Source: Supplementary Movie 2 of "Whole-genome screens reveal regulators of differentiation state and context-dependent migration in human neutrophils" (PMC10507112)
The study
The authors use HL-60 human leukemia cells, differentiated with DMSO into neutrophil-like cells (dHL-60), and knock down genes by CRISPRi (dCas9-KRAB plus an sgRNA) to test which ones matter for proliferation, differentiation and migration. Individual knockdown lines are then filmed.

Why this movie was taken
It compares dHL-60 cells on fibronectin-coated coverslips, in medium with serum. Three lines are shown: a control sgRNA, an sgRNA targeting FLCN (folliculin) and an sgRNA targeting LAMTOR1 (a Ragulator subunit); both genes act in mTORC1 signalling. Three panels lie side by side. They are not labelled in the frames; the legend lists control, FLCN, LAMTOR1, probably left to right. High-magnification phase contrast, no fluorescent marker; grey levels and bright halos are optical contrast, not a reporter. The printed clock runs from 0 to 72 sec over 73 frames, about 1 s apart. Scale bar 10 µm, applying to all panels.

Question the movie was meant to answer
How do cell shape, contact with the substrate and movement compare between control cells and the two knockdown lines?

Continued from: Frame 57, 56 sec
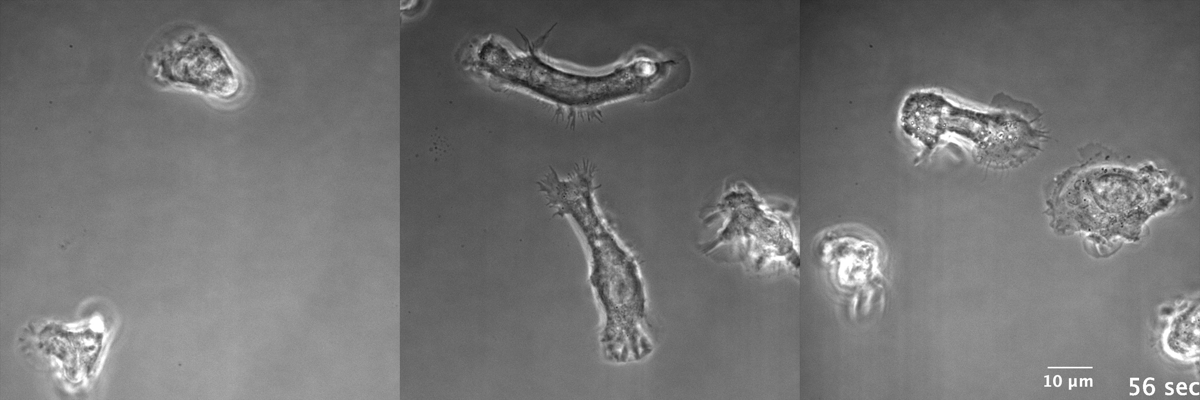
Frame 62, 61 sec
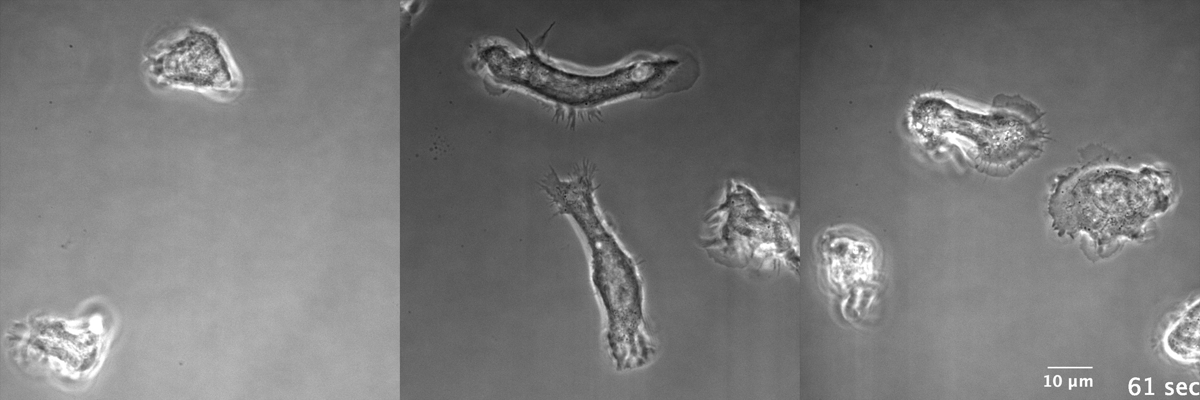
The lower control cell completes its turn. The ribbed margin that began on its flank gains about 3–4 µm in five seconds, while its former front pulls in by about 4 µm and the bright, lifted knob stays almost still. The cell thus lengthens along a new axis. Losing the old front as the new one advances is what competition between Arp2/3-driven protrusions for one leading edge would produce, and it shows that control cells also reorient but settle on a single front. The upper cell draws in its rear by about 2 µm with a slightly smaller advance at the front, leaving it more compact.

The upper FLCN-knockdown cell resolves its competing fronts further. One lamella gains about 2 µm and the opposite end withdraws by a similar amount, while its flank spikes stay put. Brief coupled movement is thus possible, so stalling is not absolute. The lower cell extends only slightly from its still-pinned end.

The stretched LAMTOR1-knockdown cell keeps shortening from its retracting end, drawing in a side process. The broad one withdraws its pointed side by 2–3 µm while its hazy lobe becomes a flatter, angular margin, which again favours a ruffle over a bleb.

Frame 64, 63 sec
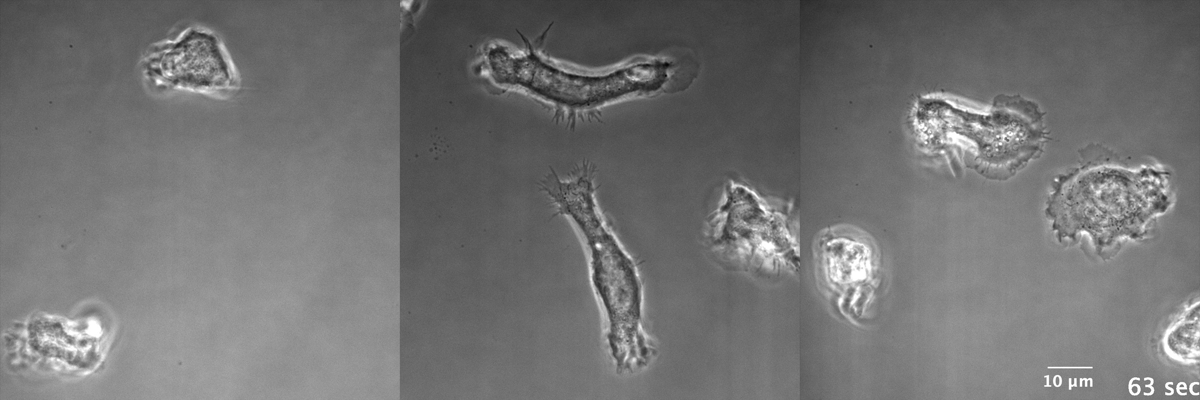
The upper control cell keeps its rear moving inward while the front pauses. Its tail corner draws in about 0.4 µm and the bright lobe there shrinks, leaving a straight, fine retraction fibre more exposed over the glass. A membrane tether to an old integrin contact probably lingers without stopping the rear, so release here is fast but incomplete. The lower control cell makes only slight changes at its ribbed front, and its lifted knob stays put.

The upper FLCN-knockdown cell's leading lamella stops gaining while the spike at its base blunts, so the brief coupled movement I described stalls again. The panel-edge cell's lower margin becomes brighter and hazier, probably as thin membrane folds off the glass.

The stretched LAMTOR1-knockdown cell continues to shorten by about 1 µm at its retracting end. Two blurred fingers remain in the notch beside it, and the spiky end barely moves. The broad cell stays flat and in place, consistent with slow rather than absent release.

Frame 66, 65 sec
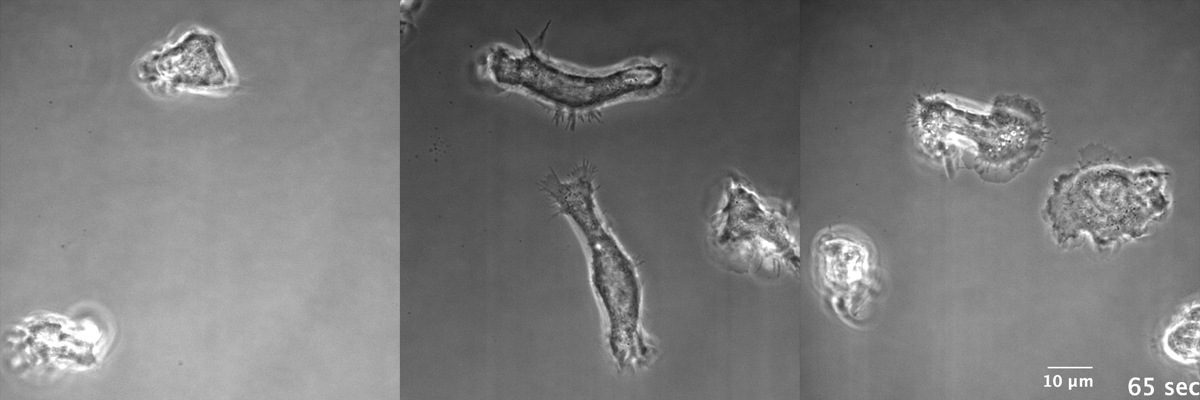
The upper FLCN-knockdown cell abruptly loses its leading lamella. The thin sheet was spread flat at 63 seconds, became a faint outline one second later and is almost gone at 65, while the dark, pointed tip at its base and the flank spikes stay put. Losing 3–4 µm of sheet this fast suggests it peeled off the glass and left focus, perhaps with actin collapse, rather than being drawn back gradually. This cell can therefore protrude without keeping a stable grip at the new edge, so slow rear release alone cannot explain its stalling; unstable leading adhesions or polarity probably contribute.

The upper control cell's front, paused until now, resumes and gains 1–1.5 µm, with rounded folds beneath its leading end, while the rear corner hardly moves and a faint fibre persists. Protrusion and rear recovery thus alternate here too.

The stretched LAMTOR1-knockdown cell spreads membrane into its notch with little travel. The phase-bright cell's fingers fold together while its trailing side draws in by roughly half a micrometre or more, so it keeps creeping.

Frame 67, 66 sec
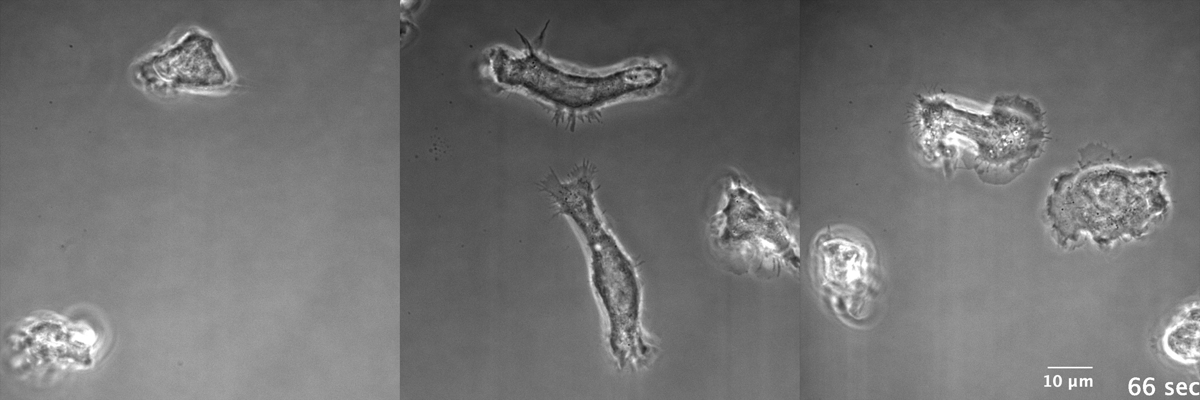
The upper control cell rearranges its front while its rear stays put. The bright arc where the thick cell body meets the frontal folds lengthens and shifts forward by a little under 1 µm. The dark folds ahead of it soften and reorganise, so cell contents are probably moving up behind ruffles that are still being rebuilt by actin. The rear corner holds within a few tenths of a micrometre, and at least one fine retraction fibre still trails from it. This fits the alternation of front extension and rear recovery described earlier, now in the front-led phase. The dimmer panel is an exposure change.

The upper FLCN-knockdown cell does not rebuild its lost lamella: its dark tip and flank spikes remain in place, so the collapse was not a one-frame flicker. The lower one stays pinned and elongated. In the LAMTOR1 line, the phase-bright cell's fingers keep blurring together and the broad cell's surface folds rearrange within a nearly fixed footprint, again without measurable travel.

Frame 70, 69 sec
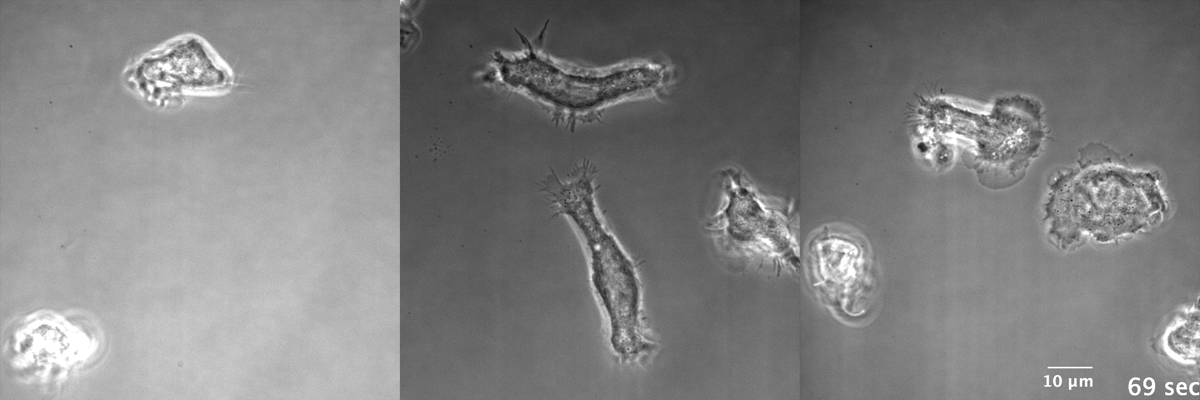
The upper control cell stays in its front-led phase and speeds up. Its leading tip gains about 2–2.5 µm in three seconds, while the rear corner follows by only about 0.7 µm and still trails fine retraction fibres. From about 68 seconds the soft frontal folds sharpen into short, stubby projections. Arp2/3-driven ruffles are probably being rebuilt there, though membrane crumpling off the glass could look similar. The lower control cell is rounding up: its front has not advanced since about 63 seconds, while its knob keeps moving in. Overexposure hides its surface in this frame.

The upper FLCN-knockdown cell loses the smooth, rounded edge at its end near the long flank spikes, leaving small dark projections, and a ring-like fold flattens at its other end. The lower cell pulls back its long-extended end by 2–3 µm into a rounded tip, leaving a thin fringe on the glass. Its elongation thus reverses at the front rather than by release of the pinned rear.

In the stretched LAMTOR1-knockdown cell, a round, dark structure with a hazy lobe appears beside the notch at the retracting end by 67 seconds and persists: a bleb or curled ruffle, which phase contrast cannot separate. Fine fibres fan out around that end, as expected of a withdrawing rear, while the opposite end carries a broadening lamella.

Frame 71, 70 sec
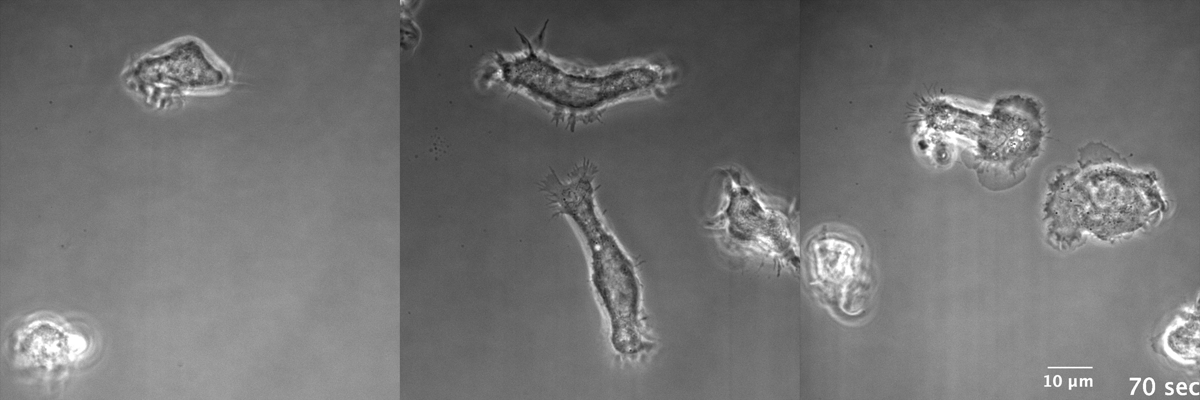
The upper control cell keeps rebuilding its front while its rear holds. The short frontal projections lengthen by a little under 1 µm into roughly parallel ridges, probably as actin polymerisation pushes out folded membrane that is not yet flat on the fibronectin. The rear corner moves no more than about 0.1–0.2 µm and still trails a fine retraction fibre, so the front-led phase continues without a new bout of rear recovery.

The lower control cell's knob is visible again as exposure falls, still a distinct, bright, rounded structure at the rear of a now compact, thick cell, so its inward movement has not absorbed it.

In the FLCN-knockdown line, the panel-edge cell's hazy margin resolves into a clearer, outward-pointing projection, while the two elongated cells keep their spikes and positions. The flat LAMTOR1-knockdown cells hold their footprints, and the dark structure and hazy lobe persist at the stretched cell's retracting end. Edge activity produces no measurable travel in the flat cells of either knockdown line.

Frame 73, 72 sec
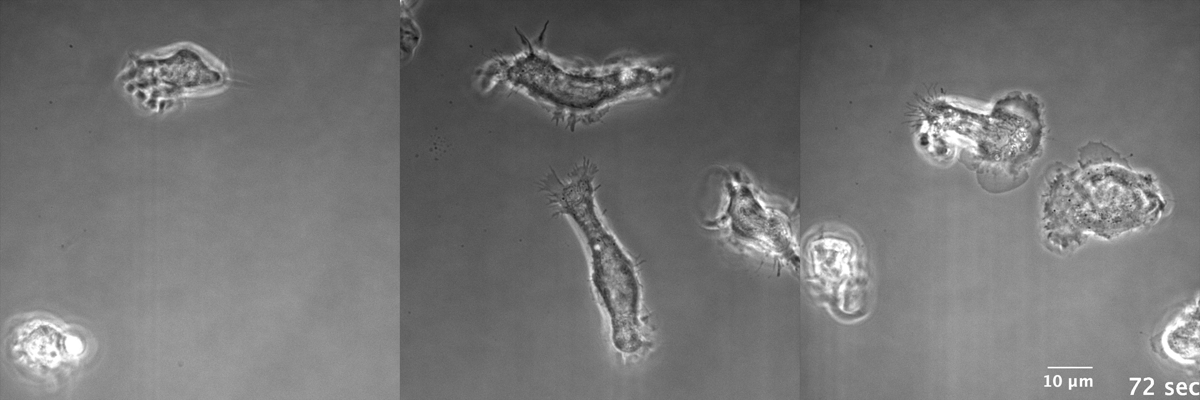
The upper control cell finishes the movie still crawling, while the lower one has rounded up. The upper cell's front gains roughly 1 µm in two seconds and its parallel ridges swell into rounded, knobbly folds, so I now favour ruffles curling up over a sheet laid flat on the fibronectin. Its rear follows by about 0.5 µm, with fine retraction fibres still trailing. The lower cell's knob moves inward by a similar amount as its neck sharpens, probably through myosin II contraction, but its front no longer advances, so the cell only shortens into a thick, bright form.

In the FLCN-knockdown line, the panel-edge cell inflates a thin, rounded veil and the upper cell's end near its lost lamella folds into a bright ridge. The lower cell's withdrawn end stays rounded within its fringe, and its rear spikes stay put. The stretched LAMTOR1-knockdown cell's hazy lobe blurs and the phase-bright cell rounds its lower lobe.

Over 72 seconds, control cells repeatedly released their rears, whereas the flat knockdown cells protruded but hardly travelled; only the poorly spread LAMTOR1-knockdown cell moved far. Persistent adhesion and unstable polarity probably both contribute; this movie cannot link either to mTORC1 activity.

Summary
DHL-60 cells crawl when actin-driven protrusion at the front is matched by myosin II contraction and integrin release at the rear. FLCN and LAMTOR1 act in lysosomal mTORC1 signalling, which this movie does not report; in other cells FLCN loss blocks TFE3 phosphorylation but spares S6K (PMC9004751), so the two knockdowns need not be equivalent. The compact cells are the control line, since the same footage is labelled so in the companion movie; the order of the knockdowns is taken from the legend. Both control cells end roughly 38 µm from where they began. They leave retraction fibres (0–23 sec), lift their uropods off the glass (lower cell 21–23 sec, upper cell 42–45 sec) and absorb much of the freed tail. The lower one turns, replacing its front with a flank lamella (42–61 sec), and rounds up from about 63 sec.

The FLCN-knockdown cells protrude but stay stretched over spiky ends. The lower one lengthens between 9 and 63 sec, then pulls its extended end back (66–69 sec). The upper one withdraws one lamella after nearing a passing cell (49–56 sec) and abruptly loses the other at 63–65 sec. In the LAMTOR1 line, the broad cell remodels in place, and the stretched cell shifts about 6 µm until about 42 sec, then returns near its start. The phase-bright cell moves about 23 µm in 72 sec.

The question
The movie answers this partly. Shape and movement differ clearly: control cells stay compact and travel (0, 9, 47, 61 sec), whereas the two fully visible FLCN-knockdown cells are long and spiky. One makes almost no net progress; the other's centre shifts about 9 µm, mostly by stretching from a fixed end. The two flat LAMTOR1-knockdown cells also end near their starts. The poorly spread LAMTOR1-knockdown cell is an exception, moving at perhaps 60% of the control pace. Outlines including the halo cover about 300–340 µm² in control cells and 500–660 µm² in the flat, fully visible knockdown cells.

Absolute speed is uncertain. By the printed clock control cells cover about 30 µm per minute, but the companion movie prints half the time per frame for the same control frames, which would double it. The within-movie contrast assumes that all panels share one interval, as the legend states.

Contact is inferred. Lasting spikes and broad footprints suggest stronger or longer-lived adhesion, but phase contrast measures neither contact area nor force. Unstable polarity probably also contributes (18–47 and 63–65 sec). With two to four cells per line and no mTORC1 readout, neither penetrance nor mechanism is established.

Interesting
1. Control uropods turn from sharp to bright and blurred within two to three seconds, while the front continues. The rear may peel off as a unit and be recovered later by contraction. I am fairly confident of the lift-off, less so of its cause. Interference reflection microscopy with a myosin II reporter, plus partial myosin inhibition, would test this.

2. The stretched LAMTOR1-knockdown cell reverses: the end carrying retraction fibres at 47 sec bears the broad lamella by 63 sec, and by 69 sec the other end carries fibres. A lasting adhesion may therefore not fix an end as the rear. A control cell also switches fronts, but it settles on one and moves on. The reversal is clear, but it is one cell. Rac or PI3K-activity reporters, compared across many control and knockdown cells, would show whether polarity is unstable.

3. The least spread LAMTOR1-knockdown cell travels farthest in its line. Excess adhesion, rather than failed motility, may hold its neighbours, but drift or incomplete knockdown could also explain it. Poor spreading alone may not suffice: in the companion movie a compact, bright-haloed ITGB2-knockdown cell ends only about 4 µm from its start over a similar number of frames. I am unsure. Varying fibronectin density or partly blocking integrins, with LAMTOR1 levels measured per cell and a flow control, would separate these.

